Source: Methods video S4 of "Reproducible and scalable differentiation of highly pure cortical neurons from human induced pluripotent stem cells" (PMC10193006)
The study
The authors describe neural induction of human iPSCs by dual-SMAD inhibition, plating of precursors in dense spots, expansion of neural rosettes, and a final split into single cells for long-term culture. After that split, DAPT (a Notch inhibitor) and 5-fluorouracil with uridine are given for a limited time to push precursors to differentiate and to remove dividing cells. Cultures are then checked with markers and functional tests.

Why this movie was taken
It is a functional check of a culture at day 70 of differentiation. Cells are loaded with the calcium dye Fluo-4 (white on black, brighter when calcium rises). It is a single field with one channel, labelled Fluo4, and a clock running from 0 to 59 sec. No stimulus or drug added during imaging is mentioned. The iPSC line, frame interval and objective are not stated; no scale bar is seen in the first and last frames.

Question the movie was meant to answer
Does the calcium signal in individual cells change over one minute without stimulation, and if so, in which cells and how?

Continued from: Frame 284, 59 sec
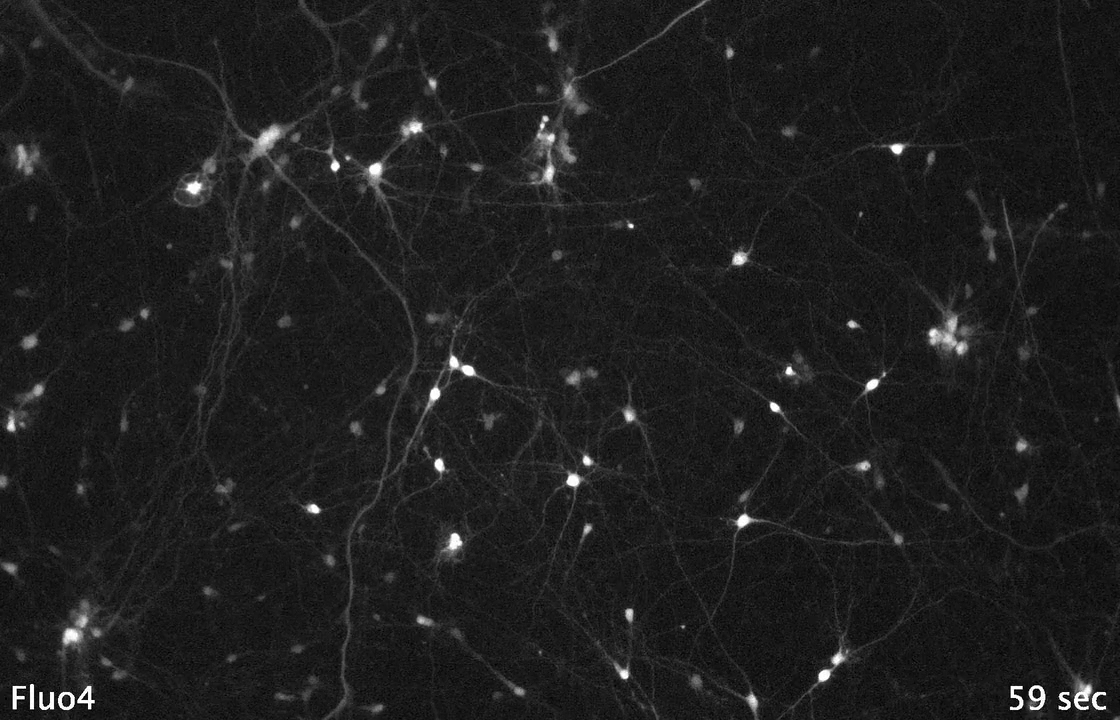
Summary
These day-70 human neurons form a sparse network of somata and neurites, and a minority of them, about thirty visible cells or neurites, generate abrupt spontaneous calcium rises, nearly sixty in all. The likely mechanism is spiking: depolarization opens voltage-gated calcium channels, calcium enters faster than pumps, exchangers and stores remove it, and Fluo-4 reports a rise that outlasts the spikes. In other iPSC-derived cortical cultures tetrodotoxin reduced or abolished such events (PMC10560759). The multipolar neuron near the centre climbs from the start, and the lower-left cell and the elongated neuron fire at about 5 sec. Activity then moves among scattered cells. The elongated neuron fires at 5, 24 and 38 sec, and the cell beside the haloed one at 15 and 31 sec. Whole-cell events at 40 and 49 sec fill long processes within about a second. Onsets sometimes fall close together, as at 23 to 24 and 31 sec, but shifting each cell's events at random in time gives similar clustering. No network-wide burst occurs, so spontaneous excitability is well supported, but synaptic coupling is not shown.

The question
Yes: calcium changes without known stimulation, in scattered cells with neuronal shape. Some rise and recover once, such as the lower-left cell. Some repeat: the farther neuron of the pair by the upper-left clump has five rises, and the upper-centre soma four, about 8 to 9 sec apart. Some ramp slowly, and some step up and stay high, such as the neuron below the touching pair. Slow change is common too: about a third of the somata visible at the start end at least 30 percent brighter, while thick cables and background do not. The movie answers clearly that calcium changes, but only partly in which cells and how. Without markers, cell type is inferred from shape; near-saturated somata, including the multipolar one, could hide changes; and spikes, plateau depolarizations, store release and synaptic drive are not separated. In cultured cortical neurons, calcium imaging alone could not tell spike trains from plateaus (PMC11452489), and striatal neurons show slow calcium oscillations that persist in tetrodotoxin (PMC3893197).

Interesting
Several cells rise and do not recover. The smaller cell of the touching pair, the small cell against the multipolar neuron, and a small soma between the upper-left clump and the star-shaped neuron are modest at 0 but bright at 48 and 59 sec. Sustained firing or plateau depolarization could explain this, but so could excitation light stressing the cells. The pattern is fairly certain, the cause uncertain. Test with lower light, longer recording and tetrodotoxin.

Neurites recover before their somata. In four cells the neurite loses half its rise in about 2 sec, the soma in 4 to 7 sec, even after each is scaled to its own peak, so a weak neurite signal is not the whole reason. Faster clearance from a higher surface-to-volume ratio is likely; the ratio helps set the decay in fine dendritic structures (PMC2034355). Block sodium-calcium exchange or SERCA to find which route dominates.

Some repeating cells slow down. A soma in the lower-left clump spaces its peaks from about 4 sec early to 13 sec late, and the farther neuron of the upper pair from about 6 to 11 sec, while the upper-centre soma keeps its pace. Adaptation currents, rising baseline calcium or light exposure could do this. Patch recording, or delaying the light, would separate them.

The compact point below the upper-centre clump brightens from 43.5 sec together with a long neurite through it, about half a second before a soma in the clump. It is probably a small soma or swelling on that neurite; whether the two are synaptically linked is open. A membrane label and glutamate receptor blockers would help.

